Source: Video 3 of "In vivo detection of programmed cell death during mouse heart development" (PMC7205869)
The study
The authors made mouse embryonic stem cells and a mouse line that express a secreted Annexin V fused to YFP (sA5-YFP) from the ubiquitous CAG promoter, and test it as a live reporter of programmed cell death. Annexin V binds phosphatidylserine exposed on the outer membrane of dying cells; unbound reporter can give weak background.

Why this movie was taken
It is a test of the reporter in a whole embryo ex vivo. One transgenic embryo (E8.75 in the legend, E8.5 in the main text) lies sagittally in a hole in 2% agarose at 37°C and 5% CO2, under medium starvation used to induce cell death. Inverted confocal, 10x air objective, single panel: transmitted light in grey, sA5-YFP in green; orange is probably the autofluorescence channel. Z-slices are 4 µm apart; the related figure shows a single slice. The printed clock runs from 0:02:18 to about 15:02 (h:min). The stated interval is 5 min, but 151 frames suggest about 6 min. Scale bar 100 µm.

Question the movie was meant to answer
How do the reporter signal and the embryo's shape change over time under starvation, and where?

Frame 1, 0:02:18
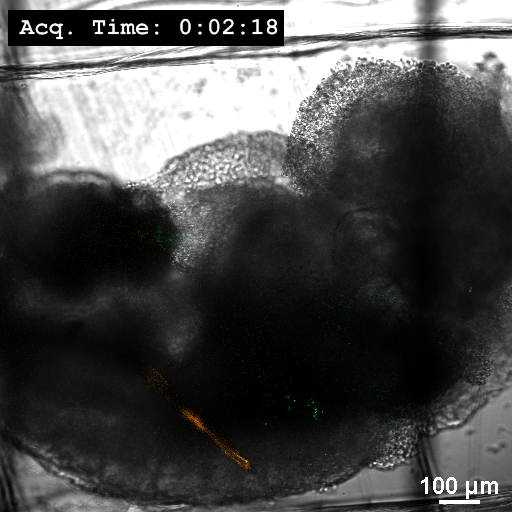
The system is a whole mouse embryo at about E8.5-8.75, when the neural tube is closing, somites are forming and the looping heart is starting to drive circulation. Its long convex margin is probably the back, with the head as a large dome at one end and the tail region as a dark lobe at the other. The thin-walled, bubbly bulge between them on the ventral side is perhaps the heart and pericardial region. Healthy cells keep phosphatidylserine on the inner leaflet of the plasma membrane. During apoptosis caspases activate scramblases and inactivate flippases, so the lipid reaches the surface, where secreted sA5-YFP can bind it. Membrane rupture would also give the reporter access, and some necrotic cells expose the lipid before they rupture (PMC10113483). Some death is normal at this stage, for instance in the neural folds, and starvation should add to it by depriving this fast-growing tissue of nutrients.

At the start, little reporter is bound: a small cluster of bright puncta lies deep in the trunk toward the back, probably a few dying cells or fragments. A fainter patch sits on the tail lobe where it meets the bulge, which could be weak binding or out-of-focus signal, while haze elsewhere may be unbound reporter. The embryo is still full and its outline largely continuous, but rounded, loosened cells already fringe the head without matching reporter signal, perhaps from dissection or early stress. Thick, opaque tissue could hide deeper death, and the autofluorescent streak is not evidence of it.

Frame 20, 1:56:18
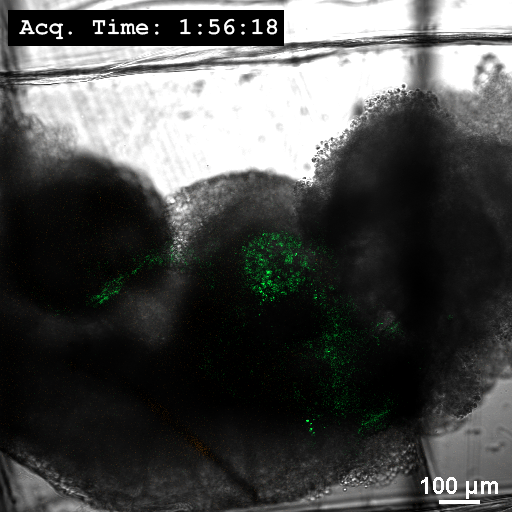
Cells in the interior are now exposing phosphatidylserine in new places, so death appears to be moving beyond the few scattered cells seen at the start. A rounded patch about 150 µm across, inside the bulge that may hold the heart, first binds sA5-YFP faintly by about 0:50 and brightens to 1:56. Its dense puncta suggest reporter on many dying cells or fragments rather than a pool of free protein. Weaker signal extends from it toward the back, and the original trunk cluster persists.

Part of this rise comes with abrupt movement. Between 1:26 and 1:32 the trunk and patch move about 10-15 µm toward the back, the patch brightens by roughly 40%, and a streak along the underside of the tail lobe becomes clear at once. Those streak cells were therefore probably already positive and moved into focus, whereas the patch's rise before and after that step is gradual and fits new death better.

Meanwhile the bulge draws in by roughly 55 µm, the head edge retracts and its loose outer layer thins, probably through tissue contraction and cell shedding. The fringe cells still bind little reporter, perhaps because secreted sA5-YFP is diluted in the medium. Onset within an hour could reflect poor oxygenation or dissection stress as well as starvation.

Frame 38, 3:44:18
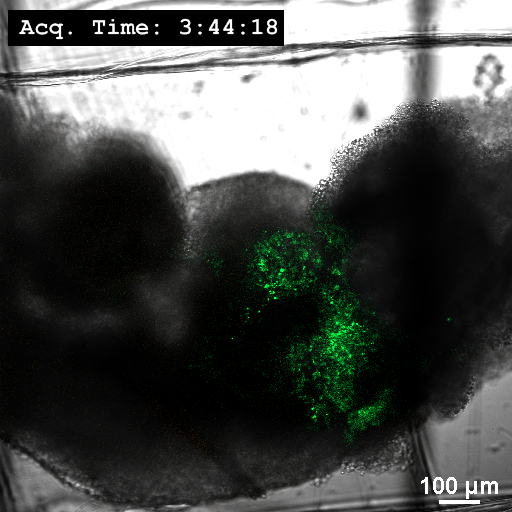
Death is now spreading mainly through tissue between the bulge and the back, on the head side, perhaps at pharyngeal or foregut level. Weak sA5-YFP binding there at 1:56 brightens gradually in place and by 3:44 outshines the rounded patch, which changes little. This suggests more cells exposing phosphatidylserine within an already affected region, or more reporter binding per cell, rather than a front sweeping out from the patch. A second focus nearer the back also strengthens, and from about 3:08 puncta extend toward the bulge-head junction. The patch's persistence suggests dying cells are being replaced or cleared slowly; elsewhere, phagocytes or neighbouring cells often engulf apoptotic cells within hours.

The tail-side streak fades as its lobe shifts toward the bulge and its edge blurs, so those cells probably left focus rather than recovered. The head keeps retracting but shows almost no bound reporter. Its opacity may hide death, so the pattern need not mean selective vulnerability to starvation; poor oxygenation could also contribute.

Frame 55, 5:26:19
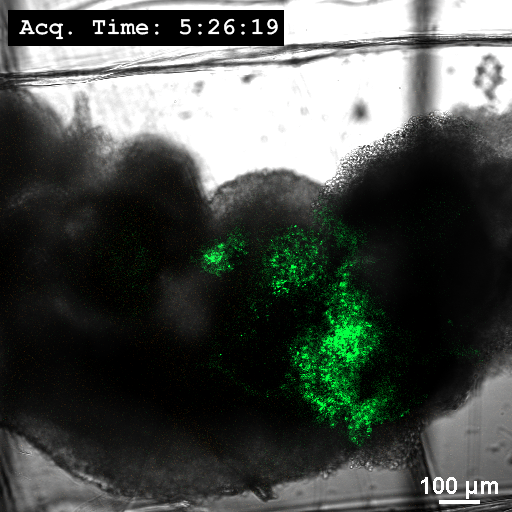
Phosphatidylserine exposure is intensifying in the tissue between bulge and back, while a separate focus brightens at the bulge's tail-side margin. That focus grows from the faint bulge end of the earlier streak. Its signal first jumps between 3:44 and 3:50, when the whole trunk moves about 10-12 µm headward and toward the back, and then climbs steadily until about 4:38 before levelling off. The jump suggests already positive cells entering focus, while the later climb leaves room for more cells dying there. If the bulge is the heart, the focus lies near the venous inflow, though this is a guess.

The main region brightens more steadily, becomes denser and nearly joins the focus closer to the back. This fits continuing recruitment of dying cells, with tissue compaction perhaps crowding them together. The rounded patch persists but dims slightly late on, through clearance, reporter loss or a focal shift; the signal cannot distinguish these.

The tail lobe advances about 60 µm headward and the bulge narrows, suggesting contraction as well as drift. From about 4:14 a faint, blurred glow about 100 µm across lies inside the tail lobe, so some death there is possible but out of focus. The head still shows almost no binding.

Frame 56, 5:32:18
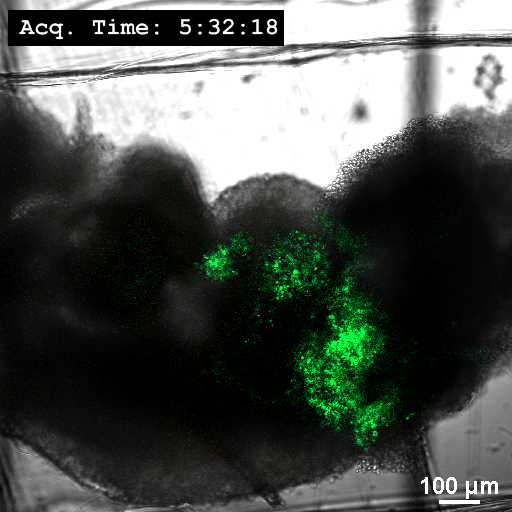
The embryo shifts as a body within its agarose well, much as it did at 3:50, while the pattern of dying cells hardly changes. In six minutes the bulge, trunk and back move roughly 10-20 µm toward the dorsal side and headward, and the tail lobe about 20 µm mostly dorsally, while the agarose edge stays put, so this is tissue movement rather than stage drift. It is faster than the earlier gradual drawing-in. The head's loose fringe moves less, so the body also bends or tilts slightly. Built-up tension from contraction may have been released, or the embryo may simply have settled as its tissue softened; a heartbeat would not carry the whole trunk.

The sA5-YFP foci travel with the tissue, and puncta in the rounded patch largely keep their arrangement, which supports reporter bound to cells or fragments rather than free in fluid. The patch looks slightly denser and brighter, but as this coincides with the shift, refocusing is likelier than new death. That also makes a focal change more plausible for its earlier dimming.

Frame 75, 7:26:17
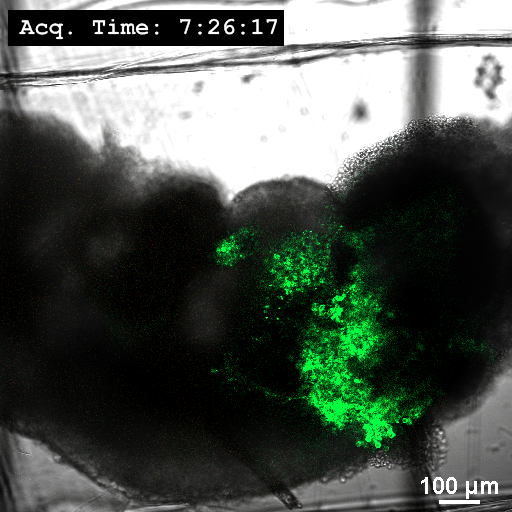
Dying cells now form one almost continuous domain from between bulge and back to the focus nearer the back. That dorsal focus gains most sA5-YFP, brightening gradually from about 6:08 and merging with the main region by 7:08, which fits continuing recruitment of cells exposing phosphatidylserine. The signal also coarsens into cell-sized spots, some ring-like, as expected for reporter on the surface of rounded dying cells, though sharper focus could contribute. A coarse cluster appears between the main region and the rounded patch late on. Rounded cells or blebs accumulate along the nearby back surface, mostly without reporter, suggesting loosening tissue but not proving death.

The tail lobe's dome flattens and sinks roughly 70 µm while its edge presses about 35 µm headward, and the bulge narrows, so deformation continues steadily after the abrupt shift. Lost turgor, contraction or softening could cause this. The blurred glow inside the lobe weakens as the lobe flattens, more likely by moving further out of focus than by clearance. The bulge's tail-side focus moves with the tissue and shrinks slightly, perhaps through clearance or defocus. Faint signal now appears in the head, so death there may be beginning, largely hidden by opacity.

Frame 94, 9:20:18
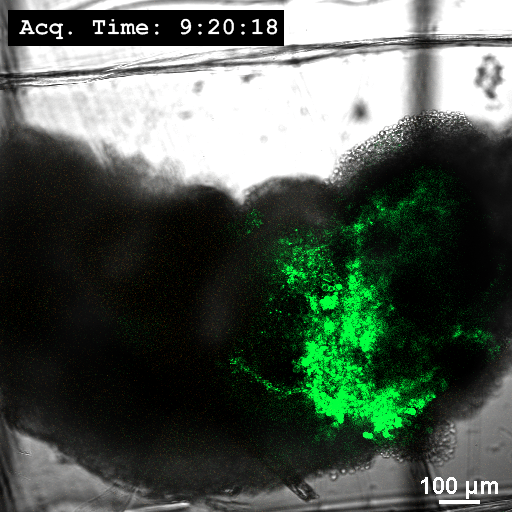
Death now reaches the head. From about 8:02, sA5-YFP brightens along a band arching from the bulge-head junction into the head, and a small streak strengthens near the head's dorsal edge. The gradual rise suggests that more head cells are exposing phosphatidylserine, perhaps in neural or mesenchymal tissue. Signal can therefore escape this dark tissue, so opacity alone may not explain the earlier silence, though refocusing could contribute.

The main domain grows brighter and denser, and the coarse cluster beside it resolves into rounded, cell-sized bodies. A chain of puncta nearly 200 µm long sharpens tailward from it, probably dying cells along a tissue boundary such as a vessel or gut wall.

The bulge's tail-side focus fades mostly by 8:26 and the rounded patch thins, through clearance, cell loss or defocus as the tail lobe presses another 35 µm headward. The head's fringe thickens with rounded cells or blebs. From about 7:44 the first few of these carry sA5-YFP, so some loosened surface cells now expose phosphatidylserine. Most look unlabelled, but the bright transmitted image over the fringe would hide weak binding.

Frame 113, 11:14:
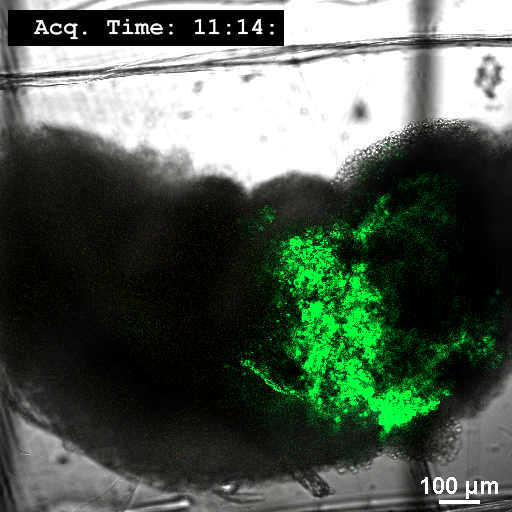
Death now intensifies at the bulge end of the main domain. The remnant of the rounded patch, thin at 9:20, fills with sA5-YFP from about 9:56 and by 11:14 is a dense mass nearly continuous with the rest. Many of its cells appear as small rings, as expected when reporter coats phosphatidylserine-exposing surfaces. The steady rise suggests new cells dying there, though focal drift may add to it. This weakens the earlier idea that clearance had thinned the patch.

Meanwhile the tailward-dorsal part of the main domain becomes patchier, and the coarse rounded bodies lose their distinctness, perhaps through fragmentation, cell loss or defocus. The chain tightens into a continuous line, favouring a tissue boundary over scattered cells. The head's arching band fades while a streak at the bulge-head junction sharpens, and weak signal increasingly links the dorsal focus to the head's dorsal edge. Labelled cells also multiply along the inner part of the head's loose fringe, so some of the loosened surface cells are dying.

The tail lobe's edge rises about 35 µm away from the back and shifts some 20 µm headward, and the back at the tail end follows it. The tail half is thus still curling slowly toward the ventral side, as contraction would cause, while the head edge retracts slightly.

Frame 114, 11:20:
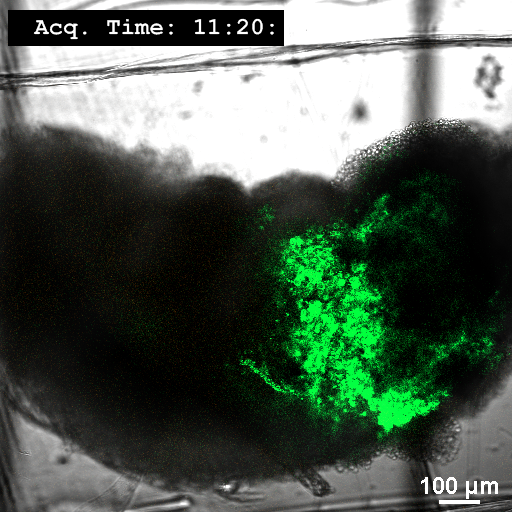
The dying tissue barely changes over these six minutes. The dense mass at the bulge end, the main domain and the dorsal focus keep their positions and nearly all of their coarse pattern, and the outlines of the head and tail lobe hold still. The embryo therefore did not repeat the whole-body shift seen at 5:32. Stable clusters and recognisable cell-sized rings again fit sA5-YFP held on phosphatidylserine-exposing membranes rather than drifting in fluid. Individual cells can expose the lipid within minutes, but across this tissue the labelled population grows over hours. The densest areas look close to saturation, so further binding there could go unseen.

The chain near the tail-side edge of the main domain now looks more like a row of small rings, roughly 10 µm across, than a smooth line. This favours dying cells aligned along a vessel or epithelial boundary, though a slight focal change could produce the same appearance.

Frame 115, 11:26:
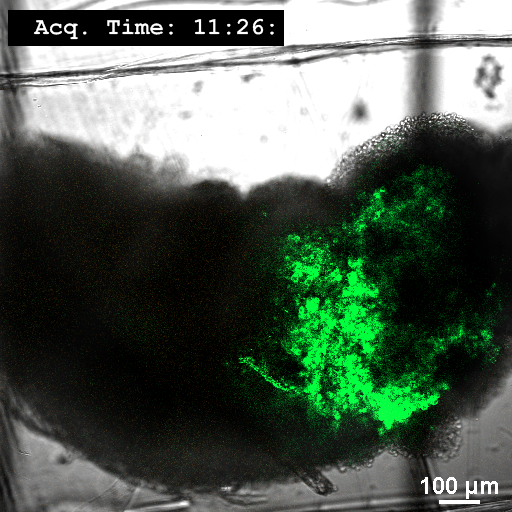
The embryo makes another abrupt shift, this time more of a roll or bend than a shift of the whole body, and it reverses the tail's slow ventral curling. The tail lobe sinks about 15-30 µm toward the back, most at its far end, and the bulge only 5-10 µm while slipping about 10 µm tailward. The head moves about 15 µm the opposite way, and the dorsal focus and chain follow it by 7-10 µm. The agarose edge does not move. Softening tissue may have slipped, or tension from contraction may have been released.

This motion probably brought different cells into focus. The head's arching band reappears across a broad area at once, while the bulge-end mass thins and the small tail-side focus nearly vanishes. Simultaneous gain and loss beside a dorsal focus that keeps its pattern suggests refocusing more than a burst of death or rapid clearance. The head therefore probably still held phosphatidylserine-exposing cells when its band faded by 11:14, so that fading need not mean clearance. By the same logic, focal change may have contributed more to the bulge-end filling than I suggested.

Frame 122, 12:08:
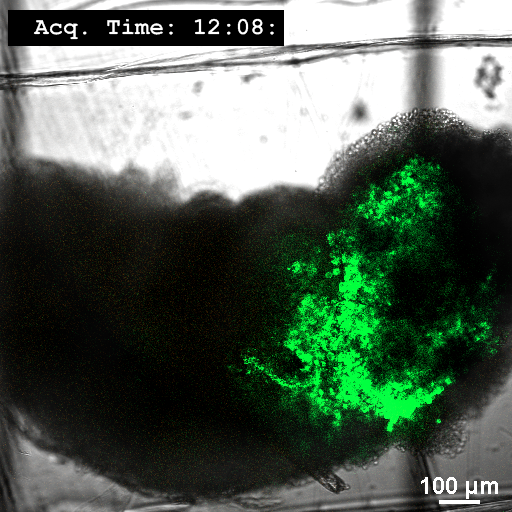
The embryo keeps rolling or bending, so the abrupt slip at 11:26 has become a sustained movement. The tail lobe sinks about 60 µm at its far end and the bulge only about 20 µm, while the head's fringe rises about 20 µm and the trunk's back slides headward and outward. This graded motion suggests rotation about a point inside the trunk between bulge and back, near the tail-side margin of the main domain, probably as weakened tissue loses stiffness or contracts unevenly.

In the head, the diffuse band gathers gradually into a dense cluster of cell-sized, sA5-YFP-bright bodies. Its steady rise after the initial jump leaves room for new cells exposing phosphatidylserine, alongside refocusing and compaction. Meanwhile the bulge-end mass shrinks, mostly between 11:38 and 11:56, to a few puncta. Engulfment or shedding could contribute, but loss of this many cells in under 20 minutes during a roll fits defocus better. The dorsal focus and chain persist. The tail lobe shows no clear binding despite its deformation, although death could be hidden in this opaque tissue.

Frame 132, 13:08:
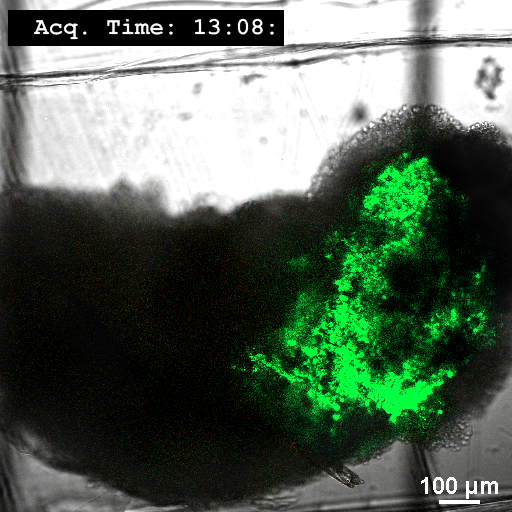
Dying cells now fill the head cluster and begin to link it to the main domain. The cluster's gaps close progressively from 12:20, before the largest tissue movement, leaving a dense mass about 150 µm across. More head cells are therefore probably exposing phosphatidylserine or binding more sA5-YFP, although compaction and refocusing could contribute. From about 12:38 a strand of labelled cells strengthens between this mass and the main domain, perhaps following one continuous tissue layer.

The main domain's tail-side flank dims gradually and blurs into haze, and the small focus near the bulge softens too. This blurring points to tissue leaving focus more than to clearance, which would more likely leave sharp remnants. The dorsal focus and chain persist.

The tail lobe sinks 60-70 µm. It nearly stops between about 12:26 and 12:44, then speeds up to some 15 µm every six minutes by 13:08, while the bulge sinks less and the head fringe rises slightly. The embryo thus keeps rolling or bending unevenly, as expected if weakened tissue yields intermittently.

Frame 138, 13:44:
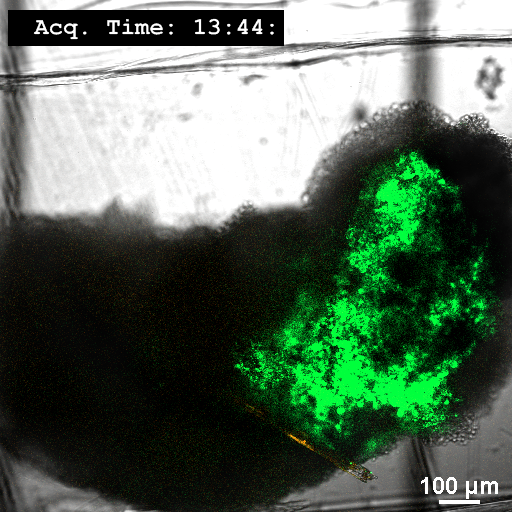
Dying cells in the head and trunk now form one nearly continuous, branching domain. The strand between the head mass and the main domain fills in gradually and is almost solid by about 13:38, as expected if more cells expose phosphatidylserine along a shared tissue layer. Rounded gaps inside the domain stay dark, so they may be lumens or tissue that is not yet dying.

The main domain's tail-side flank regains sA5-YFP, and the chain broadens into a patch of cell-sized spots. Because an autofluorescent fibre nearby comes into view over the same period, refocusing probably explains part of this gain. The flank's return also supports defocus rather than clearance for its earlier dimming.

The tail lobe sinks another 65 µm or so, the bulge roughly 25-30 µm, while the head fringe rises slightly. This movement is fairly smooth, so the tissue now appears to yield continuously rather than only in slips. The lobe still shows no clear binding, though its opacity may hide death.

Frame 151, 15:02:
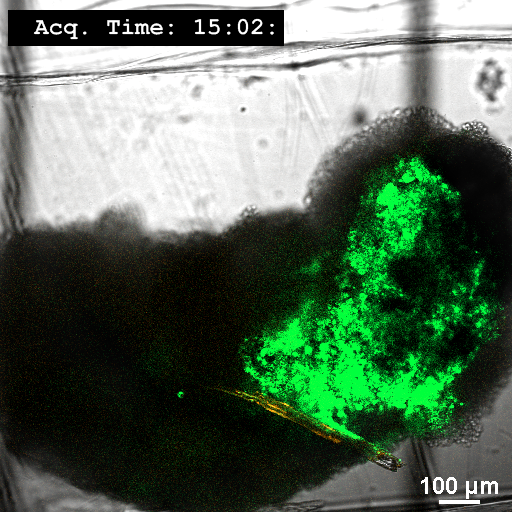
Dying cells now pack the tail-side flank of the main domain, where the broad patch left by the chain joins the rest in a dense sheet. sA5-YFP there rises gradually, mostly after about 14:08, which fits more cells exposing phosphatidylserine. But the neighbouring fibre slides about 60 µm headward over the same period, so refocusing and compaction probably contribute. Between 14:20 and 14:26 the fibre advances about 12 µm and sharpens at once, and a labelled strip along it becomes clear together with a lone ring in the tail-side tissue. That joint appearance points to cells entering focus rather than dying in those minutes. The strip may be dying surface cells pressed against the fibre. The head mass and dorsal focus add little, and the rounded gaps stay dark, which favours lumens or unaffected tissue over brief delays.

The ring is about 15 µm across and probably one dying cell or fragment. Opacity in the tail-side tissue is therefore not complete, although this cell may lie near the surface facing the objective.

The tail lobe sinks more slowly, about 25-30 µm at its far end, and the head fringe now sinks about 15 µm instead of rising. The roll is thus giving way to settling or compaction.

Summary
In a starved mouse embryo, dying cells accumulate over 15 h, so death probably outpaces clearance. Dying cells expose phosphatidylserine, which secreted sA5-YFP binds, so bound signal marks accumulating dying cells or fragments. Clearly labelled area grows from about 0.01% of the field at 0:02 to about 12% at 15:02.

At 0:02 only a few deep trunk puncta are clearly labelled. By 1:56 a rounded patch glows inside the bulge that may be the heart. From 3:44 to 5:26 death intensifies between bulge and back, possibly at pharyngeal or foregut level, and by 7:26 it joins a focus nearer the back. Head signal is faint at 7:26, clear by 9:20, dense by 13:08 and linked to the trunk by 13:44. At 15:02 labelled cells pack the trunk's tail-side flank.

The embryo also draws inward and narrows. Its trunk jumps by 10-20 µm within single intervals ending at 1:32, 3:50 and 5:32, while the tail half curls slowly toward the ventral side until 11:14. At 11:26 this reverses abruptly: the embryo rolls or bends, and the tail lobe sinks over 200 µm by the end, probably as weakened tissue contracts or yields.

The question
The movie answers partly. Frames at 0:02, 5:26, 11:14 and 15:02 clearly show bound reporter growing from scattered puncta to a branching head-trunk domain, while the embryo's outline flattens and compacts. Growth is regional, with new foci strengthening and merging rather than one front spreading. The tail side stays sparsely labelled.

Local rates are less certain. Jumps and rolling change which cells are in focus (1:32, 3:50, 11:14 versus 12:08), about a quarter of labelled pixels are saturated late on, opaque tissue may hide death, and bright transmitted light masks weak reporter. Without a matched fed control, starvation cannot be separated from poor oxygenation, dissection stress or normal developmental death. In the same study's E8.0 neural-tube movie, labelled fragments stay scattered and disappear over 10 h, so continuous accumulation is not inevitable under imaging, but age, region and settings differ. Annexin binding alone does not distinguish apoptosis from necrosis, since necrotic cells can expose phosphatidylserine even before rupture (PMC10113483). Anatomical names remain tentative.

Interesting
1. Tail-side tissue deforms most yet shows little binding: a streak along the tail lobe (1:32-1:56), a blurred glow inside it (about 4:14-6:50) and a lone ring near the end (15:02). The blurred glow suggests some death lies out of focus, so confidence in real resistance to starvation is low. Cleaved-caspase-3 staining in sections or cleared embryos, compared with fed controls, would test it.

2. Ring-like labelled cells line up in a chain (11:14, 12:08), and rounded gaps beside the head-trunk domain stay dark (15:02). Death may follow an epithelial or vessel wall, with lumens left unlabelled. The alignment is fairly sure, the tissue identity is not. Endothelial and epithelial markers with full z-stacks would identify it.

3. Rounded cells fringing the head look unlabelled for hours, but from about 7:44 some inner ones carry reporter, and by 11:14 they form a sparse band. The outer cells could be living cells that lost adhesion, or dying cells whose reporter is diluted in the medium or masked by bright transmitted light. Confidence in any of these is low. Adding purified labelled Annexin V and a membrane-impermeant dye to the medium, viewed without the transmitted overlay, would separate these explanations.

